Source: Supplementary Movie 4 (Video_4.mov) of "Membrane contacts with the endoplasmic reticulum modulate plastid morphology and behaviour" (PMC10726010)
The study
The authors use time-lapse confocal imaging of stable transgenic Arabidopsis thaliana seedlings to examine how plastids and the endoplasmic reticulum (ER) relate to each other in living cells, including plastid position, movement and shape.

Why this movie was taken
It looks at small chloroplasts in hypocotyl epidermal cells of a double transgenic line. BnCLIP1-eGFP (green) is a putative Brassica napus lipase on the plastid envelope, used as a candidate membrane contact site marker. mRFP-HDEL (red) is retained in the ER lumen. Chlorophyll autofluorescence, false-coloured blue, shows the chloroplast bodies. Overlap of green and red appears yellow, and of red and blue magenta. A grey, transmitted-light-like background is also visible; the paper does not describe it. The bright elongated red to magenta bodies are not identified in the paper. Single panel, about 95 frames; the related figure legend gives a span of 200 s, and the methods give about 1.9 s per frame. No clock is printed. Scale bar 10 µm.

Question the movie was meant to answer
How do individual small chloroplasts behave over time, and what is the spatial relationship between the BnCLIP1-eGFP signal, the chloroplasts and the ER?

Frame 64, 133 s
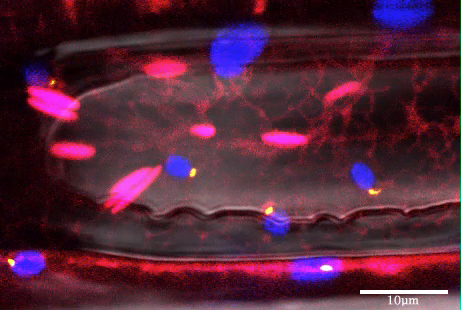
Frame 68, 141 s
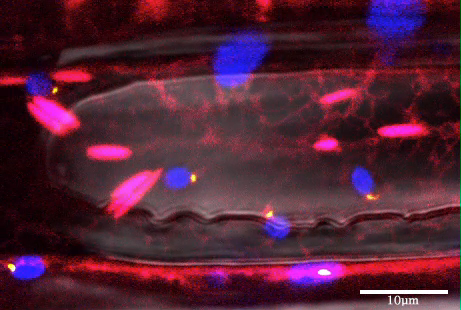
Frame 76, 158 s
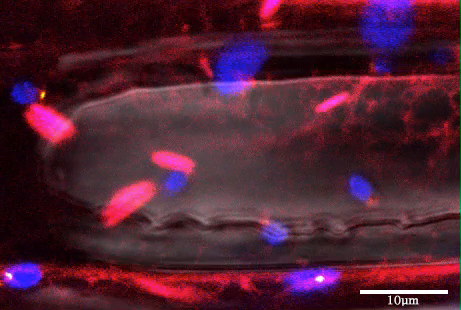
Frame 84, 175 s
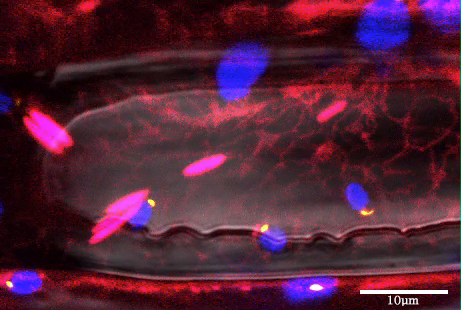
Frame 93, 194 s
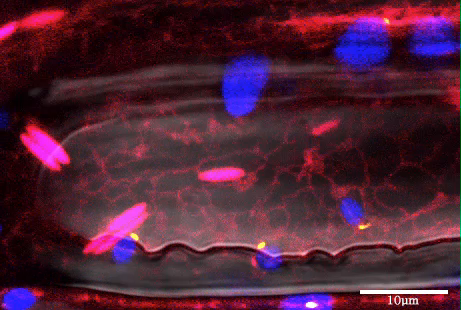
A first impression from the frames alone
The ER body swings about the end next to the BnCLIP1 spot before leaving. Seen: at 160-164 s the rod lies nearly lengthwise with one end at the BnCLIP1 spot. At 171 s it is steeply tilted, with its near end still beside the spot and its far end swung round. By 175 s it is free and the spot has stayed with the chloroplast. The notes record a pivot but not where the hinge is. Inference: a hinge at the labelled site suggests a transient mechanical link between ER-body tip and BnCLIP1 site, strong enough to resist the pull until it breaks. This is a second encounter on the same plastid, more than 100 s after the first.

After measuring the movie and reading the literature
Rod swings past chloroplast spot, but isn't pinned
A rod-shaped compartment touching the labelled end of a small chloroplast swings round as the two part, but the contact point slides along the rod, so a fixed hinge is unlikely, while a loose sticky contact was not ruled out.

What turns the rod was not tested: there is no pulling, ablation, actin label or z-stack, and I did not collect rod encounters with chloroplasts lacking a spot at the interface. What follows concerns two encounters of one chloroplast in one cell.

The movie shows small chloroplasts, each with a BnCLIP1 spot at one pole, among bright HDEL-filled rods that are probably ER bodies. The first reader saw a rod swing about the end next to the spot and inferred a hinge that held until it broke.

The swing is real. The rod comes to the chloroplast's labelled pole at frame 75 and stays within 0.4 µm of the spot centre through frame 82. It turns 39 degrees in one interval, about 81 degrees in the next, and is clear by frame 83. Rod size hardly changes and drift is small.

The fixed hinge is not supported. The tip's overhang beyond the spot ranges from 0.35 to 1.25 µm and is largest mid-swing. Seen from the spot, the first large turn centres toward the near end, 0.8-0.9 µm from the spot, which favours the reader; seen from the cell, it centres near the rod's middle. The larger second turn centres 1-2 µm from the spot. Slip in the first turn is below the random median, but 18% of random directions slip as little.

In the first encounter the spot runs from one tip of a rod to the other in about 6 s. So the contact point moved in 2 of 2 encounters. Against plain contact, rod and spot had travelled together for several seconds beforehand at steady spacing. Another rod, with no spot or chloroplast beside it, turns about 99 degrees in frames 5-10. One of its five steps is hinge-like, near a cluster of rods; the rest are not. This shows that large turns can occur without the spot, not how often.

I favour ordinary contact and shear as the two are carried apart (about 65%). A sliding adhesive contact remains possible (about 18%). Sampling at about 2 s in a single plane leaves the path between frames unknown.

The paper does not mention the rods in what I read and searched. Figure 3D shows some beside chloroplast b, unlabelled, and appears to stop before this event. It already proposes transient, breakable ER links at BnCLIP1 sites, so a linked reading would be a variant of its claim. Sampled frames of four other movies show no comparable event, and searches found no report of ER bodies pivoting on plastids. Interest is low: one organelle encounter, seen once.

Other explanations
(1) Pinned mechanical link between rod tip and BnCLIP1 site, breaking at 82-83: about 5%. For: spot-frame rotation centre toward the near end and within 1 µm of the spot for 81->82. Against: moving contact point in 2 of 2 encounters; lab-frame centre near mid-rod; 82->83 centre 1-2 µm from the spot.
(2) Mobile (sliding) adhesive contact or shared ER membrane at the labelled site: about 18%. For: steady spacing in both encounters, co-travel in frames 16-22, below-median slip, and the paper's spot-ER association. Against: steric contact with shared streaming gives the same; the spot sits on the pole that touches, so label and geometry cannot be separated; no spot-free plastid was compared.
(3) The rod steered by its own actin track or ER strand: about 8%. For: a spot-free rod also turns. Against: untested, no actin label.
(4) Artefact (identity swap, rolling in z, sampling): about 4% for the swing itself; rod size is steady and only one such rod is there. But two intervals of about 2 s carry nearly all the turning, so the path inside each is unresolved, and the rod may lie at another depth.

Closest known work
Nearest opened: PMC10726010 (the source). Same cell and movie; proposes transient BnCLIP1-ER links and their break during stromule retraction; does not mention the rods. What is left as new is only one rod-chloroplast encounter with a swing and a sliding contact point. It cites Andersson 2007 (not opened; up to 400 pN to separate ER from chloroplasts). PMC11255254 (opened by keyword): VAP27-ORP2A at ER-chloroplast contacts; no ER-body match. PMC13680970 (opened by keyword): indirect organelle motion by hitchhiking or flow in plants, the class the favoured explanation belongs to. PMC8137707 (opened by keyword): motile epidermal chloroplasts; no ER bodies at spots. PMC6959254 (opened by keyword, no match). PMC8990311 (title and abstract opening only): ER as mediator of organelle behaviour. Seven searches found no paper on ER bodies pivoting on plastids.

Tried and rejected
Fixed tip hinge: axis fits at three thresholds, drift correction and rotation centres in lab, spot and plastid frames. Frame-to-frame turns of automatically linked rods: 0 of 5 near-spot and 2 of 98 far links exceeded 30 deg, but one of those two (-89 deg at frame 2) may be a mislink, and the set missed the reported swing and the spot-free one, so it is not evidence either way. First segmentation of the first encounter merged rods; a stricter fit resolved it, with distances to a tighter mask and so about 0.2 µm larger. Red-channel view at gain 2.5 saturated and is uninformative; a fine ER thread between tip and spot could not be tested in the saturated merged display. Not run: spot-free plastid-rod encounters, a frequency comparison, other chloroplasts' encounters with rods.

